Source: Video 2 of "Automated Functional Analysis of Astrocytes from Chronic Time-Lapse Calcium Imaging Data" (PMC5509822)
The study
The authors develop FASP, software that analyses time-lapse calcium imaging of astrocytes. It looks for "functionally independent units" (FIUs), groups of connected pixels sharing one calcium time course, and estimates that time course. They test it on simulated and real recordings.

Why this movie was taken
It is an example of the simulated data, so no living cells are filmed. Unit shapes and baseline brightness come from templates extracted from real astrocyte images, placed at random. Some units are assigned calcium activity and others are left inactive; Gaussian noise is added. Green is pseudo-colour for simulated calcium-indicator fluorescence (brighter means higher signal). Left: the input movie. Right: the same movie with red-pink contours, apparently the units reported by FASP (the available caption is cut off before describing this panel). Simulations in the paper used 2 s per frame for 200 s; this file has 95 frames, so exact timing is uncertain. No clock or scale bar.

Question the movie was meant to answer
Where and when does brightness change in the simulated units, and how do the outlines relate to those changes?

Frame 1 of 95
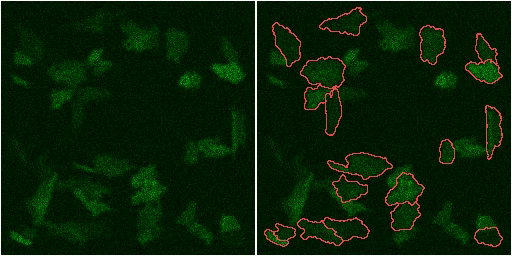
This system is a model of an astrocyte field rather than living tissue: each patch is a simulated functional unit whose shape and resting brightness come from real astrocyte images. In living astrocytes, transmitters acting on G-protein-coupled receptors commonly raise IP3, which releases calcium from the endoplasmic reticulum. Calcium binding brightens the indicator, and pumps then restore the resting level. Such events can fill a whole cell or stay within a process, so a unit is defined by its shared time course and need not be one cell. Here none of that chemistry operates; assigned activity traces stand in for it, and the test is whether FASP can recover active units from noise, silent units and touching neighbours.

The units now show a patchwork of baselines, from faint elongated patches to a bright compact one, all grainy with added noise. Brightness alone does not reveal activity, because in real cells resting signal also depends on indicator amount and cell thickness, and one frame cannot separate baseline from an event under way. Several bright units carry no outline, while some outlined ones barely exceed background. The contours, already present at the start, probably summarise activity detected across the whole recording, and some divide adjoining units that look continuous here.

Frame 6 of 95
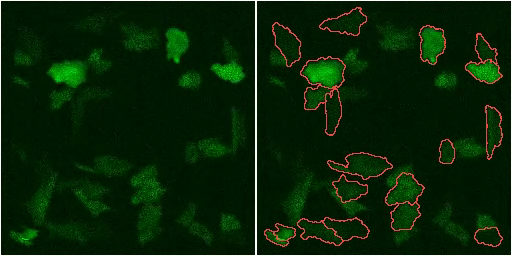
Several units have begun their assigned calcium events, and in two of them the rise travels instead of appearing everywhere at once. In the large upper-left unit and the upper unit right of centre, signal first lifts in a small patch at the lower edge at frame 4, sweeps upward behind a curved front, and fills nearly the whole unit about two frames later (roughly 4 s if frames are 2 s apart). This imitates an intracellular calcium wave: in living astrocytes, calcium released at one site sensitises neighbouring IP3 receptors, so release regenerates along the cell. It also refines my earlier description: pixels in one unit can share a time course with delays between them.

The earliest event is in the outlined unit below the large lower central one. It lifts near their contact at frame 2, fills by frames 3–4 and has lost most of its signal by frame 6, while the unit above stays at rest. The right member of the corner pair at lower left and the already bright unit near the right edge also rise from frame 3. The patch adjoining the brightest unit stays at rest, as expected of independent neighbours. All clear risers are outlined, supporting the idea that contours mark activity, not baseline.

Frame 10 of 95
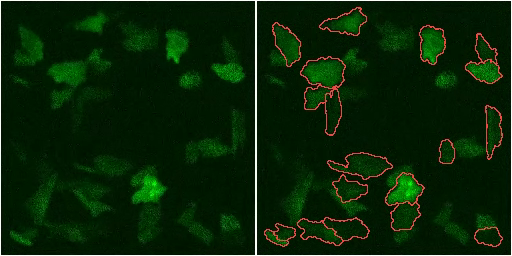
The field hands activity from one set of units to another: the early events are decaying as new ones begin. The brightest unit at upper left fades steadily through the interval without losing its shape, and the lower-left corner unit falls back almost to rest. Recovery therefore outlasts the rise, matching living astrocytes, where store release is fast while SERCA and plasma-membrane pumps clear calcium more slowly.

In the lower central unit, the signal starts in the lower part at frame 7, advances behind a pointed front, occupies most of the outline by frame 8 and continues to intensify. The unoutlined shoulder beside it stays at rest, and the outlined unit below, which fired about five frames earlier, only sinks to rest, so these touching patches have separate activity. In real tissue, gap junctions can pass such waves between astrocytes; no front crosses either contact here.

Near the top, two formerly dim units also rise, one of them from a patch toward its broad right end that spreads outward in both directions. Both were outlined before they lit, strengthening the view that contours summarise the whole recording. The upper unit right of centre fires again at its lower edge at frame 9, before its first event has cleared, so a unit need not return to rest between events.

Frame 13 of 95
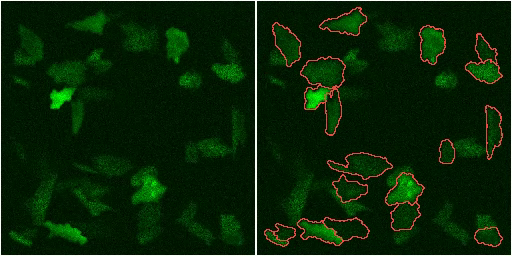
Four resting units start calcium events while earlier ones recover. Below the fading large upper-left unit, a compact unit first lights as a crescent at its lower right edge, fills by the next frame and keeps intensifying: the front crosses first, then amplitude builds. In living astrocytes, that would suggest local release regenerating across the cell, followed by continued store release; here it is an assigned delay and trace.

The slender unit beside it rises one frame later, which could pass for intercellular spread. Its signal, however, begins at the far lower end and moves toward the contact, the reverse of what simple gap-junction transfer predicts, so the near-coincidence is probably chance timing.

Near the bottom left, another unit ignites toward its right side and spreads left, while its outlined right-hand neighbour stays dim. Their contour thus separates different time courses, not just shapes. At the bottom right, a faint outlined unit brightens weakly from frame 12, while the brighter unoutlined patch against it stays at rest, a clear case of the contour choosing activity over baseline. Meanwhile, the large upper-left and lower central units continue their slower decay.

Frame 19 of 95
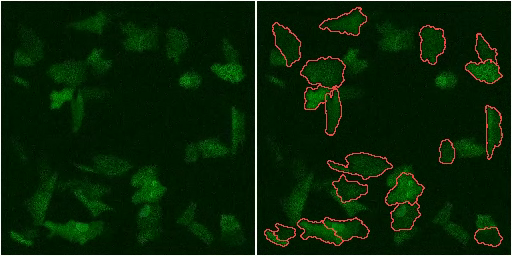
The field is mostly recovering, until a new group of events starts at the end. The compact upper-left unit and the upper unit right of centre dim steadily while keeping their shapes, as though clearance acts throughout each cell; the slender unit peaks around frames 14–15, then fades.

Near the bottom left, the right-hand neighbour that had stayed dim starts to rise at frame 18 beside the shared contour. By frame 19 that end is brightest and signal extends rightward. Below the lower central unit, its outlined neighbour lights in a small patch near their contact, the same place as in its opening event. The slender right-edge unit begins its first event, while the unoutlined patch touching its lower end stays at rest.

Both starts near recovering neighbours resemble gap-junction transfer of IP3 or calcium. But they come several frames after those neighbours rose, roughly 10 s or more at 2 s per frame, and no front crosses the contacts. Separately assigned timing is the likelier explanation, and these distinct onsets support keeping the touching units apart.

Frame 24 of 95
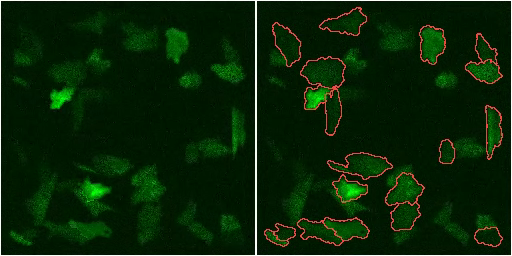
Several units now repeat their activity, and one seems to reuse its starting site. The compact upper-left unit, still above rest, reignites at frame 23 as a crescent on its lower right side, where its first event began, and fills by frame 24. In living astrocytes, recurring initiation sites can reflect local clusters of sensitive IP3 receptors; here the model probably reuses a delay pattern. The upper unit right of centre also fires again, from its lower part at frame 21 to nearly the whole outline by frame 22.

An outlined, formerly faint unit in the lower left half ignites at its right end at frame 22, spreads leftward and becomes one of the brightest by frame 24. Its baseline gave no hint of this amplitude, and the unoutlined patch beneath stays at rest.

The two events begun around frames 18–19 each fill their units by frame 20. The one below the lower central unit fades noticeably sooner, so decay differs between units.

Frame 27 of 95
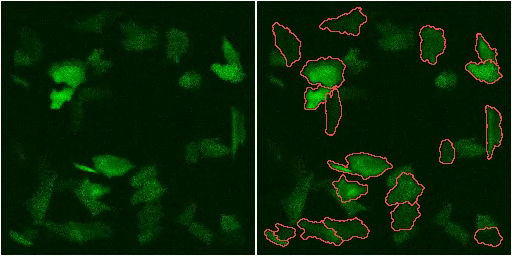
The large upper-left unit begins another event, in the closest imitation yet of calcium passing between astrocytes. Its compact neighbour had already filled when, at frame 25, the large unit lights beside their contact; signal occupies most of it by frame 26 and then intensifies. Gap-junction IP3 could produce this order in tissue. In the first round, however, the large unit fired several frames before the compact one, also starting at its lower edge. A repeated internal delay pattern with independently assigned event times therefore remains likelier.

In the lower left half, an oval unit begins to lift toward its right end at frame 24 and is mostly filled by frame 25, while its thin process rises about a frame later and is clearly bright at frame 26. One contour encloses both. A single wave running from the oval into the process would give this order, but so would two units with close timing, so one round cannot decide between them. At upper right, two touching units also rise around frames 26–27, yet have separate contours; this near-coincidence alone would not distinguish them, so the separation must rest on other evidence.

The lower-left event below the oval decays within a few frames, its brightest core fading last.

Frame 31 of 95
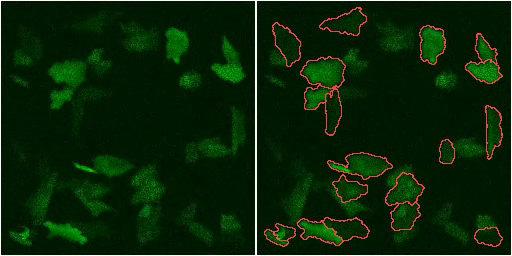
Repeated events keep reusing the same launch sites, suggesting that each unit carries a fixed internal delay pattern. The upper unit right of centre has returned almost to rest, then reignites at its lower end at frame 28 and nearly fills by frame 29, following the route of its frame 21 event. Near the bottom left, the left member of the touching pair also fires again, from its middle-right part, while its neighbour stays dim. In living astrocytes, a persistent cluster of sensitive IP3 receptors could anchor such sites.

By frame 31, the unit below the lower central one restarts at the same patch near their contact, although the unit above does not visibly rise first. This further weakens the gap-junction reading. A patch also lights in the right corner unit beside its contour with the left one, which stays at its steady resting level, so nothing was there to be handed across.

The upper-left pair fades together after separate onsets. The oval dims while its thin process stays bright, so the two halves of that contour clear at different rates, a first hint that they are separate units.

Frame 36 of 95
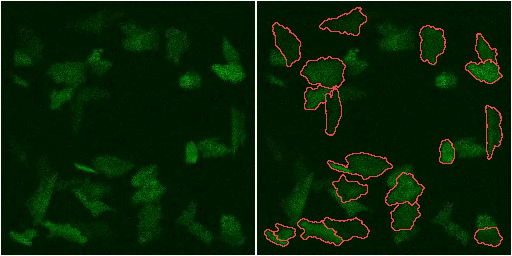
The field is mainly in recovery, with two new events. The small outlined unit beside the resting patch at right centre starts to brighten around frame 33 on the side facing that patch, fills within about two frames and is still bright at frame 36. The larger patch touching it never responds and has no outline, so the contour picks out the active member of a joined pair, and the rise beside the contact cannot have come from its silent neighbour. The faint outlined unit at the bottom right also repeats its weak event around frames 33–35, again beside an unoutlined patch that stays at rest.

The two events begun at frame 31 run their course quickly. The unit below the lower central one and the right-hand corner unit fill by frame 32, then fade markedly by frame 36. The upper unit right of centre also drops close to rest, while the compact upper-left unit stays above rest. In living astrocytes, such differences could reflect how fast SERCA and plasma-membrane pumps clear calcium; here they come from the assigned traces.

The lower central unit stays at its resting level throughout, apart from a single bright speck at frame 35 that is gone by the next frame. The thin process now dims as well, but still outlasts the oval.

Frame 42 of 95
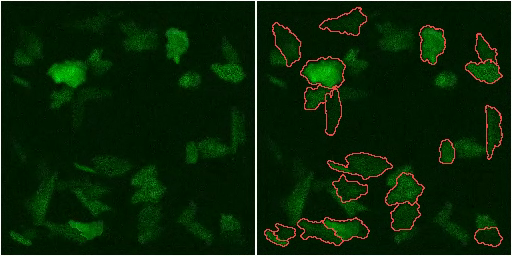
Four units start new events, mostly from sites they have used before, and the large upper-left one now speaks against calcium passing between neighbours. It lights at its lower edge near the compact unit at frame 40, fills mostly by frame 41 and then intensifies, while the compact unit only keeps dimming. In tissue, a gap-junction trigger would be expected to follow a neighbour's rise; here the same route runs without one, so a fixed internal delay pattern explains this event and probably the earlier apparent handover.

The upper unit right of centre reignites at its lower end at frame 39, nearly fills by frame 40 and is already weakening at frame 42. Near the bottom left, the right member of the touching pair starts beside the shared contour at frame 41 and spreads rightward, while its left neighbour continues to fade. At frame 42 the far upper-left unit begins to rise again.

The large unit's new event reaches the same peak as its first two, so each unit appears to repeat not only its route but also its amplitude, as a reused trace would. In living astrocytes, amplitude more often varies with how full the stores are and how much IP3 is present.

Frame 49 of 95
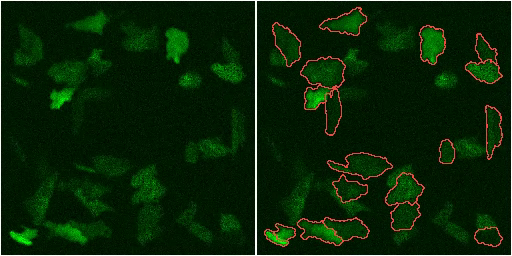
Several units start new events, and the upper-left pair reverses its firing order again. The large unit only fades, while its compact neighbour reignites at frame 48 from its usual lower-right crescent and fills by frame 49, about eight frames after the large one fired. Order and lag now vary between rounds, which fits independently assigned times better than gap-junction coupling.

The corner pair is the strongest lookalike for transfer. The left unit is clearly bright by frame 47, and at frame 48 the right one lights beside their contour. That is also where it started at frame 31, so a fixed launch site could explain this too. In the bottom touching pair, the left member ignites from its middle-right part as its right neighbour fades.

The unit below the lower central one fires at frame 43, fills by 44 and is nearly at rest by 47, again unusually brief. The top unit rises from a patch at frame 45, and the upper unit right of centre reuses its lower end at frame 47.

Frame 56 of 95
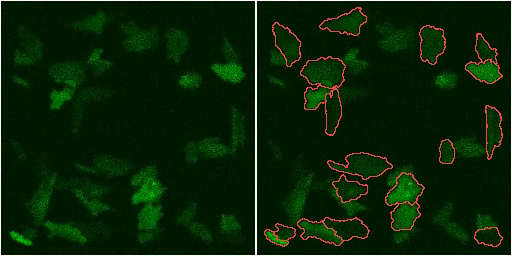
The field recovers for most of this interval, then three units fire almost together at its end. The unit below the lower central one lights beside their contact at frame 55 and fills by frame 56. The lower central unit begins in that same frame 55, at its lower left corner, and brightens most at frame 56. In tissue, starts this close could suggest a shared trigger or fast IP3 exchange through gap junctions. But neither unit clearly leads, and the lower unit's events at frames 31 and 43 drew no response above; both starts also match earlier launch sites, so chance timing remains likelier. The large upper-left unit also begins again at its lower edge at frame 56, while its compact neighbour keeps fading.

At upper right, the lower member of the touching pair brightens over frames 50–51, peaks near 52 and then declines, while its partner remains dim throughout. That supplies the evidence for separate units that their near-common rise at frames 26–27 could not.

The right corner unit again fades much sooner than its left neighbour, losing half its rise in about three frames against about eight, suggesting that decay rate, like launch site, is a recurring unit property.

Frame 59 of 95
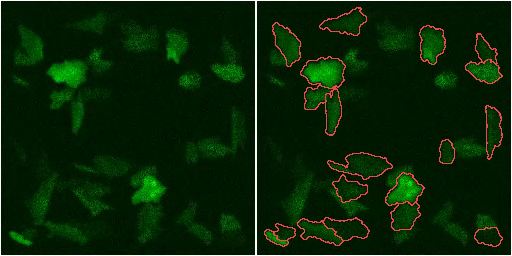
Four units fire within three frames, and the slender one repeats an earlier test of coupling. The large upper-left unit fills most of its outline by frame 57, then intensifies. The slender unit touching its lower edge follows, but its signal is strongest at the far lower end at frame 58 and extends up toward the contact by frame 59. Gap-junction entry of IP3 should start at the contact. The slender unit ran the same way in its first event, so a fixed internal route and chance timing remain the better explanation.

The upper unit right of centre again lights from its lower end at frame 58; by frame 59 weaker signal covers most of it, but the lower end is still clearly strongest. At the far upper left, an outlined unit brightens from a central patch at frame 57 and fills over the next two frames, while the unoutlined patch adjoining it stays at rest.

The lower central unit stays bright as the one below sinks almost to rest by frame 59, so their near-common start gives way to separate decays, supporting the contour between them.

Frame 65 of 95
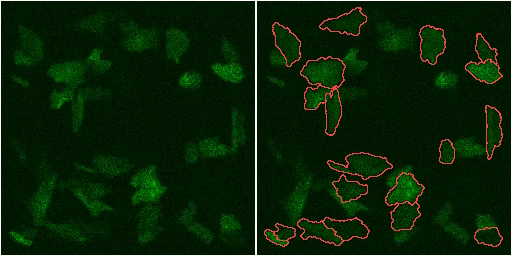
The field spends almost the whole interval in recovery, with no new wave until the last frame. The large upper-left unit loses much of its signal by frames 61–62 and then fades more slowly, as clearance would if its rate fell with the calcium remaining. The upper unit right of centre peaks near frame 60 and is close to rest by frame 65, while the slender unit brightens to about frames 60–61 before dimming. The lower central unit also declines, but keeps a brighter core.

At frame 65 the compact upper-left unit reignites as its usual lower-right crescent, while both touching units are fading and no front reaches it. Its starts, around frames 11, 23, 48 and now 65, are irregularly spaced although the site stays the same. In living astrocytes, chance openings within a sensitive IP3-receptor cluster could produce that combination. Here it fits a fixed delay pattern with separately assigned event times.

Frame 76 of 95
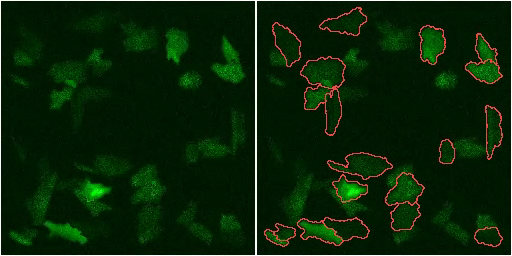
Nine units start new events, mostly from sites they have used before, and two provide fresh tests of coupling. The unit below the lower central one lights near their contact at frame 69, fills by 70 and is nearly at rest by 74, while the unit above shows no rise. The right corner unit also starts beside the shared contour at frame 69, while its left neighbour shows no rise. Both fit fixed launch sites better than gap-junction transfer.

The outlined unit in the lower left half repeats its frame 22 route: a patch at its right end at frame 74 becomes a nearly full, intense event by 76. The unoutlined patch beneath stays at rest, so its contour separates a large response from adjoining silent signal. At upper right, the lower unit is bright by frame 69 and its partner clearly rises by 74, adding evidence for separate time courses. In the bottom touching pair, the left member fires from its middle-right part at frame 72 while the right one stays at rest.

The upper unit right of centre fires at frame 69 and again at 75, before the first of these events has cleared, and is among the most active units. At frame 76, the large upper-left unit restarts at its lower edge while its compact neighbour fades.

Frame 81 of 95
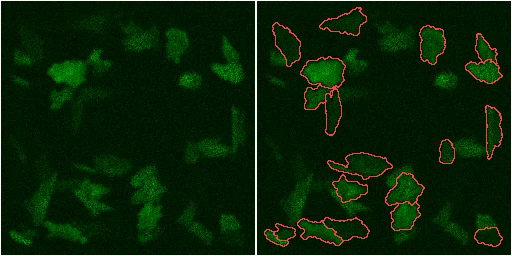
The field turns mostly to recovery after the large upper-left unit completes its event. From the lower-edge patch, signal fills most of the unit by frame 77, peaks around frames 78–79 and then declines slowly. The compact and slender units touching it do not rise, again giving no sign of gap-junction-like transfer.

The intense unit in the lower left half behaves differently: it loses most of its signal by frame 81, its right-hand core fading last, as in its earlier event. In living astrocytes, a core that outlasts its surroundings could reflect longer local release or weaker clearance; here it probably reflects larger assigned amplitude.

The unit below the lower central one rises again from about frame 80. Its starts, near frames 2, 19, 31, 43, 55, 69 and now 80, are 17 frames apart at first and then 11–14, with almost the same peak each time. They are somewhat more even than the compact unit's, whose gaps range from 12 to 25. In tissue, store refilling and IP3-receptor recovery could set a loose rhythm; here it probably belongs to this unit's assigned trace.

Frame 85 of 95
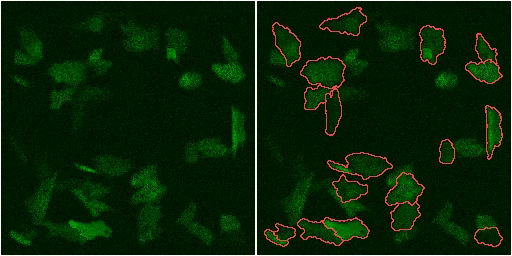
The right member of the bottom touching pair produces the strongest new event, while its left neighbour loses signal. It lights beside the shared contour at frame 82, spreads rightward through frame 83 and nearly fills by frame 84, with a sharp step at the contact. Gap-junction entry could start there too, but its events around frames 18 and 41 used the same site, so a fixed delay pattern remains likelier.

At frame 85 the thin process beside the oval brightens alone, while the oval stays at rest. In the first round the oval led by about a frame, so a single wave with a fixed route from oval into process does not explain both rounds. With their different decays, this suggests that FASP enclosed two independent units in one contour.

The right-edge unit rises first along its straight inner side from frame 82, then extends across its width. By frame 85, the upper unit right of centre reignites at its lower end, and the far upper-left and top units start from patches. The unit below the lower central one is already fading, keeping its events brief.

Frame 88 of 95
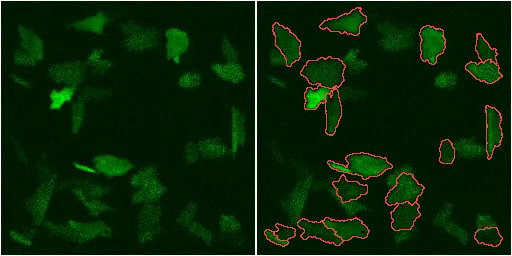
The oval now fires after its thin process, and their order separates them further. The process was already bright at frame 85, but the oval lights at frame 87 on its far right side, with a sharp front facing the process, and fills by frame 88. A wave leaving the process should enter from the opposite end, and in the first round the oval rose first. Two independent units remain likelier; because their clear events have twice nearly coincided, FASP may have found their time courses similar enough to merge.

The compact upper-left unit reuses its lower-right crescent, faint at frame 86 and clear at 87, then fills by frame 88 and intensifies strongly. The slender unit starts at frame 87, a one-frame lag as in round one, but again at its far lower end. Because the compact unit fired at frames 23, 48 and 65 without a clear slender response, this pairing still looks like chance, not gap-junction coupling.

The upper unit right of centre fills most of its outline by frame 86, while the top unit builds more slowly.

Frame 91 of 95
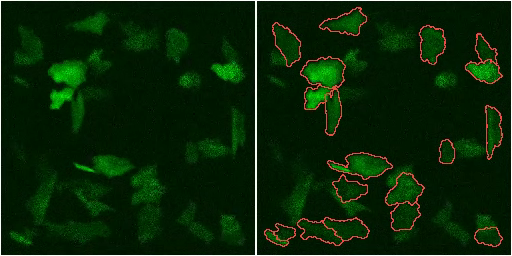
The large upper-left unit starts another event just after its compact neighbour, recreating the earlier apparent handover. The compact unit filled at frame 88. At frame 89 the large unit lights at its lower edge beside their contact, its front arches upward through most of the unit by frame 90, and only a thin margin remains dim at frame 91. In tissue, IP3 crossing gap junctions could give this order and short delay, as around frames 23–25. But the large unit launched from the same edge near frames 40, 56 and 76 without a fresh compact-unit rise, and the compact events at 48 and 65 drew no prompt response. Fixed routes with independent timing still explain all rounds better.

At upper right, the lower unit brightens from its left end at frame 90 and across most of its area by 91, while its partner stays dim. The faint outlined unit at the bottom right also repeats its weak event from frame 89. The upper unit right of centre falls almost to rest, again decaying faster than the oval, which fades only slightly.

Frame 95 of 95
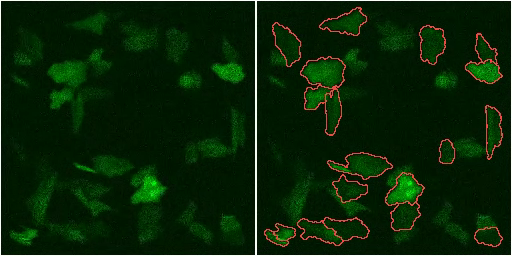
The lower central unit starts a final event without its lower neighbour, which makes gap-junction-like triggering an even less likely account of their frame 55–56 pairing. Signal lifts in its lower part at frame 92, covers most of the outline by 93 and keeps intensifying around bright cores. It follows the route of the earlier events, while the unit below and the unoutlined shoulder stay at rest.

The right corner unit again lights beside the shared contour at frame 92, fills by 93 and is already fading by 95. Its left neighbour is at its own steady, rather bright resting level and does not rise, so no calcium signal was there to cross the contour. The large and compact upper-left units dim together, and the oval fades while its thin process stays brighter, again suggesting two units within one contour. At frame 95 the left member of the bottom pair begins to lift at its usual middle-right site.

Across the recording, most contours separate active from silent or independently timed units. Recurrent launch sites and changing firing order fit assigned delays and traces, as expected of simulated data, and cannot establish astrocyte coupling.

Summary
This model of an astrocyte field combines realistic unit shapes and resting signal with assigned calcium traces and noise. In living astrocytes, IP3-driven release would raise calcium and pumps would clear it; here, programmed traces imitate both. The units fired repeatedly and asynchronously over 95 frames, about 190 s if frames are 2 s apart. Many events began at one site, crossed the unit within about two frames, then intensified and faded more slowly, losing half their rise in 2–8 frames depending on the unit. Activity ranged from one event (the left corner unit, from 46) to ten (the upper unit right of centre). The large upper-left unit started near frames 4, 25, 40, 56, 76 and 89, from its lower edge, reaching nearly the same peak each time. Its compact neighbour started near 11, 23, 48, 65 and 86, from its lower right. Order and lag between them changed, as independent timing predicts. The unit below the lower central one had seven brief events, the first at frames 2–4. At frame 95 the lower central unit was still in an event begun at 92, while the unoutlined patches had stayed near rest throughout.

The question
The movie answers where and when signal changes clearly, but validates the outlines only partly. Active units flare repeatedly, as frames 24, 49, 76 and 95 show against frame 1. Every clear riser is outlined, including units faint at rest, and every outlined unit fires at least once. Bright unoutlined patches stay flat, with no event even as large as the weakest outlined unit's, at the bottom right. The contours therefore follow activity rather than baseline, and their fixed presence suggests a whole-recording summary. They separate touching units with different timing, such as the bottom pair (frames 24 and 76) and the lower central pair (95). One contour probably joins two units: the oval leads its process at frames 24–26, but the process brightens alone at frame 85, before the oval. Without the assigned unit map or full caption, boundary accuracy and events hidden in the noise cannot be measured.

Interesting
First, units reuse launch sites: the compact upper-left unit starts from the same edge at frames 11, 23, 48, 65 and 86. In tissue this could mark a sensitive IP3-receptor cluster. I am confident of the repetition, but here it probably reflects fixed delays. Inspecting the simulation code would test this; in astrocytes, faster imaging with local IP3 uncaging or loss of IP3R2, whose knockout abolishes GPCR-evoked astrocyte calcium responses [PMC4228853], could.

Second, independent units can mimic gap-junction transfer, as the upper-left pair does around frames 23–26 and 86–90. The large unit starts within three frames of two of the compact unit's five events, which shifted timings match about a quarter of the time, so chance suffices. In cultured astrocytes, touch-evoked waves do pass nearby by gap junctions and farther by extracellular ATP [PMC5640625], so a tissue test would need connexin 43/30 deletion and ATP-receptor block.

Third, the unit below the lower central one fires at 2, 19, 31, 43, 55, 69 and 80, gaps of 17 and then 11–14 frames, while the compact unit's gaps run from 12 to 25. In cells, store refilling or receptor recovery could set a rhythm, and the same paper's recording of human astrocytes contains both rhythmic cells and cells that fire once. With seven events, and other units here nearly as even, confidence in a special rhythm is low. Longer or repeated simulations would test regularity; in astrocytes, partial SERCA block should alter the interval.

